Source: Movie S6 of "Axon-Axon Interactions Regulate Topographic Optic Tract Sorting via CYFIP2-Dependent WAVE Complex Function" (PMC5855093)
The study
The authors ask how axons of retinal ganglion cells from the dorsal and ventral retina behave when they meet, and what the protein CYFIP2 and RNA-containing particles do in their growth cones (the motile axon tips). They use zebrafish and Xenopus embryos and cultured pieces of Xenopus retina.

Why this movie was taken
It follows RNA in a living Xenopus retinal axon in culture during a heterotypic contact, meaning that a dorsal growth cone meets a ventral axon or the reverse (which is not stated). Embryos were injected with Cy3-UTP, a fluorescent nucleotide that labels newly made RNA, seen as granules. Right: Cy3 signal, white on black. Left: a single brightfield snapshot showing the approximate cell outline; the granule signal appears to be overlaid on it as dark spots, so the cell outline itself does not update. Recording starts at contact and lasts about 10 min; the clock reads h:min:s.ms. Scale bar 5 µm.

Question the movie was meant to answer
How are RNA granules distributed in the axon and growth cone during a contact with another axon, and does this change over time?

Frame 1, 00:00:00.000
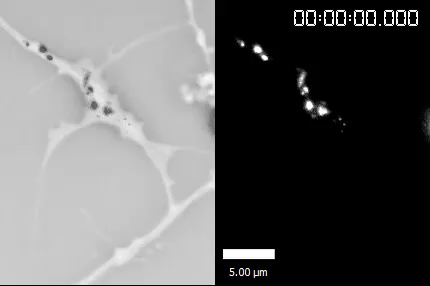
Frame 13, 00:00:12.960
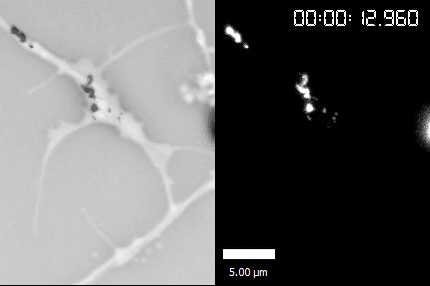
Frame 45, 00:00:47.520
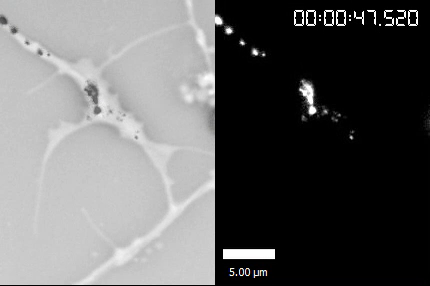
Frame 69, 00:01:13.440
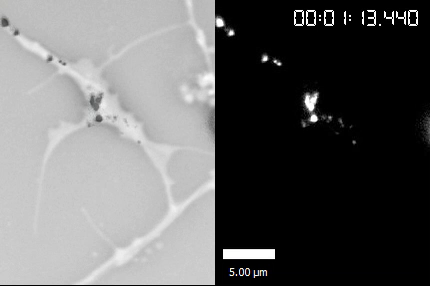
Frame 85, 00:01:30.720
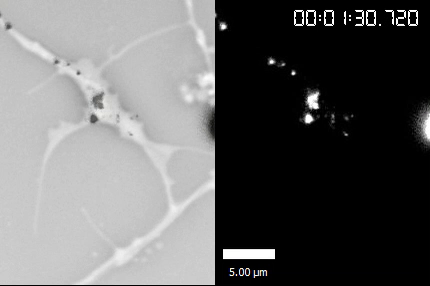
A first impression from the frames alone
RNA goes to the contact-bearing side and stays out of the growth cone's other major arm. The growth cone has a second large arm with a broad base and no visible axon contact, which the notes do not use as a comparison. A few faint puncta and the bright distal body lie near its root in the first 3 min (about frames 32-161). The distal body is then exported, and no sampled frame shows RNA out along this arm. All later distal traffic goes to the contacting process or the small side branch next to it. This is an internal control and hints at polarised RNA delivery within one growth cone. The contacting side also continues the line of the shaft, so simple geometry or a pre-existing microtubule bias could explain it.

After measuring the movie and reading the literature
RNA enters one growth-cone arm, skips another
In one nerve-axon tip, RNA granules moved out along the arm that points straight ahead and touches another axon and never far into a second, sideways arm, but direction and contact go together in this single cell, so the cause is unknown.

The decisive tests of cause cannot be run here: there is no recording before contact, no microtubule label and only one growth cone. What follows describes one cell.

A growth cone with several arms must share its cargo among them. The first reader saw RNA granules travel along the arm touching another axon and stay out of a second large arm. The pixels bear this out. In 0 of 557 frames does Cy3 pass 3 µm into the left arm, which is about 14 µm long. Cargo visits its root five times, last in frame 299, and never goes on. In the contact arm, signal lies beyond 6 µm in 344 frames, and its furthest reach rises from a median 3.6 µm to 12.1 µm. The result holds at four thresholds and in both panels. No frames are repeated.

Whether contact causes the choice is untested, and the measurements point both ways. Against contact: the growth-cone body is already asymmetric in frame 1, reaching 3.7 µm on the contact side and 0.3 µm on the other. A thin process that the reader missed appears to end on a different axon and gets no RNA, while a side branch without visible contact does. The contact arm is nearly in line with the shaft and broad, while the left arm turns about 110° and has a narrow neck. In the one no-contact growth cone available, CYFIP2-GFP, only a proxy for RNA, is brightest straight ahead.

For contact: RNA passes 6 µm only from frame 182, about 3.3 min, near the 3.5 min shift the paper reports after contact. Width is no barrier, since 0.48 µm processes carry RNA, and the left root was reachable. The upper-right filopodium is thinner still and so weak evidence.

I lean to a pre-existing track (about 55%, inferred), with contact-directed delivery (about 25%) and a retracting left arm (about 15%) open. The outline is one snapshot and the cell moved.

The paper reports entry into the periphery after contact but does not compare arms. Fig 6E is one loosely similar case. Near-side RNA movement toward netrin-1 (PMC6139529) and RNA entry into persistent branches (PMC5563073) are known. New here is only the arm-by-arm count in one contacting cone. Recording many two-armed cones before and after contact, including contact by the off-axis arm, would decide it.

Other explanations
1. Contact-directed delivery, about 25%. For: first passage beyond 6 µm at about 3.3 min, close to the paper's 3.5 min shift after contact; 5 left-root visits, none going on. Against: frame 1 bias; the apparent upper-right contact gets no RNA; one cell. The timing fits any rise in traffic, so it does not show steering.
2. The left arm was retracting or short-lived, about 15%. For: in Xenopus retinal axons RNA invades persistent branches and rarely short-lived ones (PMC5563073); the cell moved from its snapshot. Against: the arm's fate cannot be seen.
3. Display threshold or focus hides RNA in the left arm, about 5%. For: clipped background. Against: same result at thresholds 8-80; puncta are seen at its root. Both panels agree but derive from one signal.

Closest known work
PMC6139529 (passages read), nearest: same cell type; a netrin-1 gradient shifts β-actin RNA granules to the near side within 4-7 min, with microtubule-dependent entry into the periphery. Differs: soluble cue, one mRNA, no axon contact; EB1 did not polarise, which is against microtubule bias as the cause in that setting.
PMC5563073 (passages read): endogenous RNA granules enter persistent retinal axon branches and rarely short-lived ones. Differs: branches in vivo, not arms of one contacting growth cone.
PMC5855093 (source): contact is followed by RNA entry into the periphery. Differs: no arm-by-arm comparison.
PMC6333918 (passages read): Cy3-RNA granules associate with endosomes in these axons; no arm choice in the passages read.
PMC4337609 (abstract only): in Aplysia RNA goes throughout the arbor and translation is local, a caution against directed delivery.
Left as new: an arm-by-arm count during axon contact, in one cell.

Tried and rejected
Frame repeats or splices: none. Threshold dependence: none from 8 to 80. Text overlap: masked, and the upper-right process was checked in the left panel. Width as a full barrier: rejected. "Left root never accessible": rejected, 5 visits. "The whole bias exists at frame 1": narrowed to the growth-cone body. A granule-choice significance test was not done because episodes are not independent and granules start off-centre. mmc3, mmc5 and mmc6 cannot test repetition. Searches found no paper on contact-driven RNA delivery to one arm.

